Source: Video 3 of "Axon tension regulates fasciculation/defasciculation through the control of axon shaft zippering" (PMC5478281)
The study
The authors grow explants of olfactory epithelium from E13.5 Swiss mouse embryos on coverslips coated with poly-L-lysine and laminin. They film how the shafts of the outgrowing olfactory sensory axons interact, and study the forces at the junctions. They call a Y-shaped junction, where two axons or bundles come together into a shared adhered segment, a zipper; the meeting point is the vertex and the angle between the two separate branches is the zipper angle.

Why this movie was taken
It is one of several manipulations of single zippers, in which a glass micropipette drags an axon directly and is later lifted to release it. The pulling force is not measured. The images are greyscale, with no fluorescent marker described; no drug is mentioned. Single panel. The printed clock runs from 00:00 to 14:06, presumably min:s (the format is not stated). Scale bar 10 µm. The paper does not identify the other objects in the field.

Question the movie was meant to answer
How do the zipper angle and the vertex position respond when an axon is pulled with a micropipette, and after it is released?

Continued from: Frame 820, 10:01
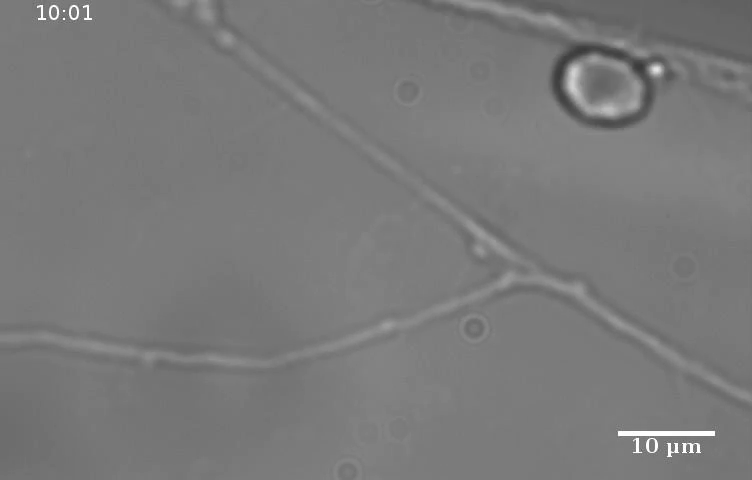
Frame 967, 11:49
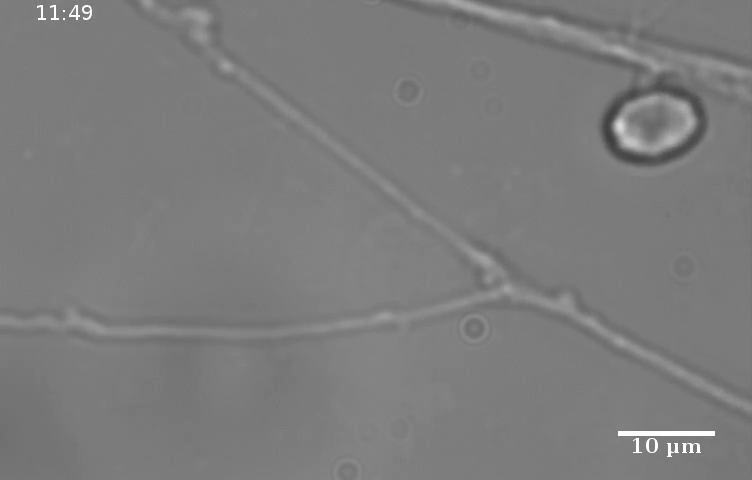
The zipper now relaxes slowly and re-zippers. The upper axon swings nearly 3 µm farther toward the lower branch, less than half of it by 10:19. The lower branch loses its bend and draws into a shallow arc, rising up to 3 µm as slack is taken up. My suggestion that the bend marked a lasting substrate attachment therefore looks wrong; any hold there was temporary.

The upper axon's meeting point with the lower one moves about 3 µm back to the old vertex site, roughly half of this by 10:30, while that site stays almost level along the shaft and the shared shaft's swelling moves only about 1 µm. The adhered stretch has thus lengthened by 2–3 µm, closing the gap opened by the pulls. The mean rate, about 1.6 µm/min, falls within the 1–3 µm/min reported for induced zippering in similar explants (PMC4699001). Adhesion probably drives this against friction. The swelling on the upper axon then approaches the lower one and begins to form a new small web around a remnant gap. The angle eases to about 49–53° near the junction and 42° overall, nearing its starting range.

The lower branch's distal swelling travels about 8 µm away from the vertex in two hops, at 10:12–10:25 and 11:04–11:10, with a pause between. The nearer swelling barely moves, so transport, or abrupt freeing of a snag, is likelier than uniform recoil.

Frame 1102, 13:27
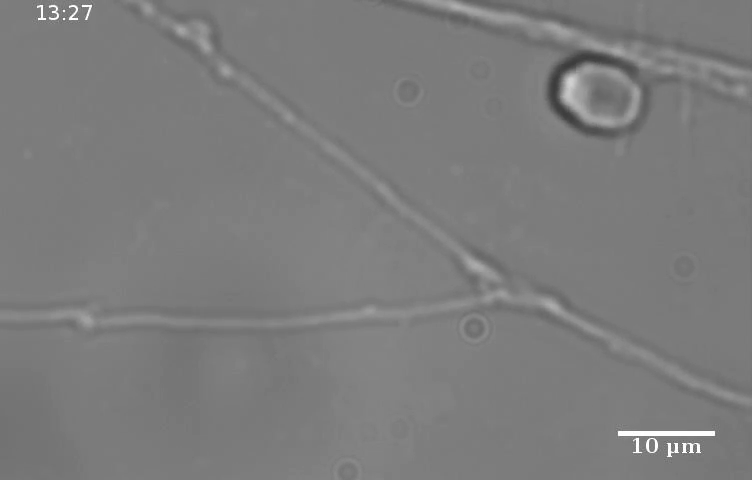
The zipper has nearly settled after release, with the branches relaxing more slowly than before. The lower branch flattens by about 1 µm at mid-length, spread over the first minute or more, probably taking up its last slack. This lowers the angle near the junction by about 5°, to the high 40s, while the angle across the whole branches stays near 41°. The vertex drifts about 0.8 µm toward the branches. A finer irregularity farther along the shared shaft moves about half as far, so any further re-zippering is no more than a few tenths of a micrometre. The small web and remnant gap at the crotch persist. From about 13:00 a tiny membranous bump appears in the outer corner between the upper axon and the shared shaft and moves about 2 µm toward the upper axon, probably a small protrusion or film starting to fill that corner.

The shared shaft's swelling shortens and slides about 2 µm toward the vertex, while the nearer lower-branch swelling moves nearly 2 µm away from it, mostly after 12:40. Shaft sliding alone cannot explain both, so transport or remodelling continues.

The rounded body shifts about 6 µm and comes to lie against the neighbouring bundle, perhaps drawn in by a tether; the zipper does not respond.

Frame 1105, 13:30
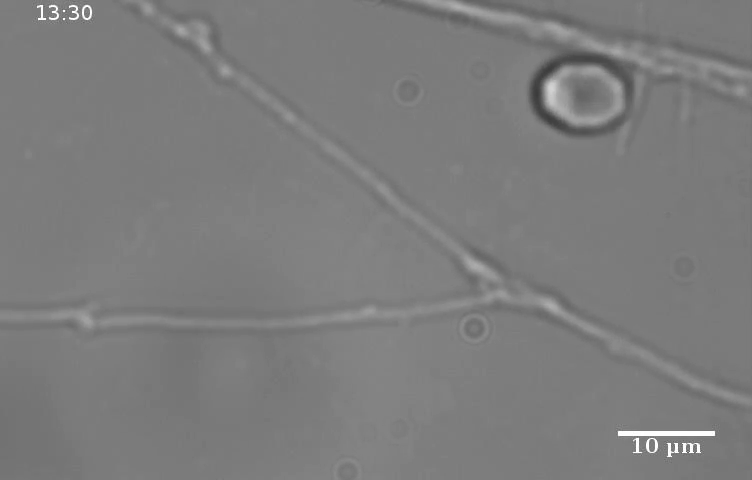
The zipper stays at its settled, post-release configuration over these three seconds. The vertex, both branches and the swellings on them and on the shared shaft keep their places to within about 0.1–0.2 µm, and the angle remains in the high 40s near the junction. The small bridge and remnant gap at the crotch also persist. This fits branch tension and adhesion being close to balance, although slow re-zippering against friction would not show in so short a time.

Only the rounded body moves, shifting about 1.7 µm along the neighbouring bundle in the last second or so, with a change in its refractile pattern that suggests rocking or rolling. It is therefore still loosely held, and my suggestion that a tether drew it in is weakened; drift or fluid motion could do the same. Its shift uncovers more of a thin process, about 9 µm long and probably a filopodium, extending from that bundle. The tip was already visible, so this is exposure rather than growth.

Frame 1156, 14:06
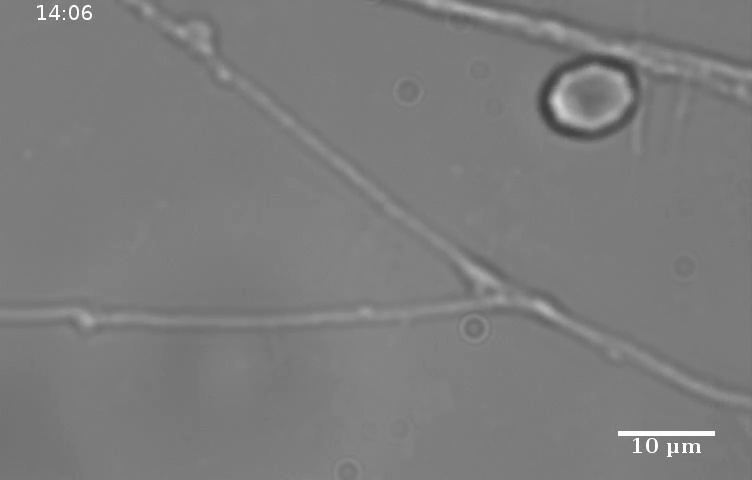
The released zipper stays adhered and makes only a slow final adjustment, with no clear further advance of its vertex. Over these 36 seconds the vertex drifts about 0.5 µm, mostly sideways toward the lower branch's side, and the adjoining upper axon and shared shaft shift with it. The overall angle stays near 41°, within its rough starting range, while near the junction it eases by a few degrees to the mid-40s as the lower branch flattens. Branch tension and adhesion are probably close to balance, although friction could still slow a final approach.

Pulling therefore deflected the junction, opened its angle and parted a few micrometres of the adhered stretch, and release largely reversed all three. The crotch still keeps a small web around a tiny gap. On the outer side, a thin film completes a straight edge between the upper axon and the shared shaft, so membrane probably continues to remodel there. The shared shaft's swelling moves about 0.8 µm toward the vertex, more than the junction itself, so transport or remodelling continues.

A probable filopodium on the neighbouring bundle swings about 1.5 µm at its tip, and the rounded body keeps rocking beside it; the zipper shows no matching response.

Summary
Two olfactory sensory axons, or thin bundles, adhere into a shared shaft. Adhesion favours zippering, while tension in the diverging branches favours separation. From 00:00 to 00:12 the pipettes pulled the branches apart; they straightened and pivoted, and the vertex was dragged along without clear peeling. The junction then held to 03:05. After harder pulls (03:05–03:14) it opened slowly from within: from about 03:50 the axons began to part beyond the old vertex, by 1–2 µm at 05:14, and then stalled. Further pulls (06:24–06:36) extended this to about 3–3.5 µm, leaving a bridge at the old crotch. The far end did not advance further, but the bridge thinned and parted between about 07:45 and 09:00.

The lower branch was released at about 09:37 and bowed, probably slack. The upper branch was released by about 09:53 and sprang partway back within seconds. By 11:49 the slack was largely taken up, and the adhered stretch had lengthened by 2–3 µm, at about 1.6 µm/min. The zipper was near rest by 14:06. Elastic recoil was fast, whereas peeling and re-zippering were slow, probably because of friction.

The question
Partly answered. The zipper angle rose in steps with pulling, from roughly 30–45° (00:00) to 50° (01:59), just over 55° (06:13) and about 72° (06:36–08:25). After both releases it fell to about 44° (10:01), then 41° across the whole branches (14:06), near its starting range. The vertex was carried micrometres with the axons, and also moved along them: 3–3.5 µm of unzipping, in steps that partly lagged the load, and a similar distance of re-zippering after release. The old vertex site ended roughly 1.5–2 µm from its start. The reversibility of angle and adhered length is clear. Whether each plateau reflects adhesion–tension balance or friction is not, because force was unmeasured, one zipper was filmed, and strands parting inside a bundle could mimic some of the early opening. In similar explants, induced zippering runs at 1–3 µm/min, and balance of tension and adhesion gives a static zipper (PMC4699001).

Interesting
1. The slackened lower axon straightened over minutes (09:50 to 14:06). It may restore tension by actomyosin contraction, though passive viscoelastic recovery or pulling from beyond the view could do the same. In fly motor axons, slackened axons likewise straighten within about five minutes and then rebuild tension (PMC5660205). The straightening here is certain, the cause is not. Repeating the release with blebbistatin, while measuring tension with a force probe, would test this.

2. Swellings moved independently of the shafts. The lower branch's distal swelling travelled about 8 µm away from the vertex in two hops (10:12–10:25 and 11:04–11:10), while a nearer one barely moved. Transport of organelles or a membrane swelling is likely (moderate confidence), though freeing from a snag could also give hops. Labelled mitochondria or vesicles, a membrane dye and microtubule disruption could distinguish these.

3. A small bridge outlasted the first parting but failed during the long hold, and a new web with a tiny gap formed at the crotch as the axons re-zippered (from about 11:20). It could be a strong adhesive patch, a membrane tether or a strand within a bundle (low confidence as to which). Labelling adhesion molecules and membrane, followed by electron microscopy of the same junction, would show its structure.

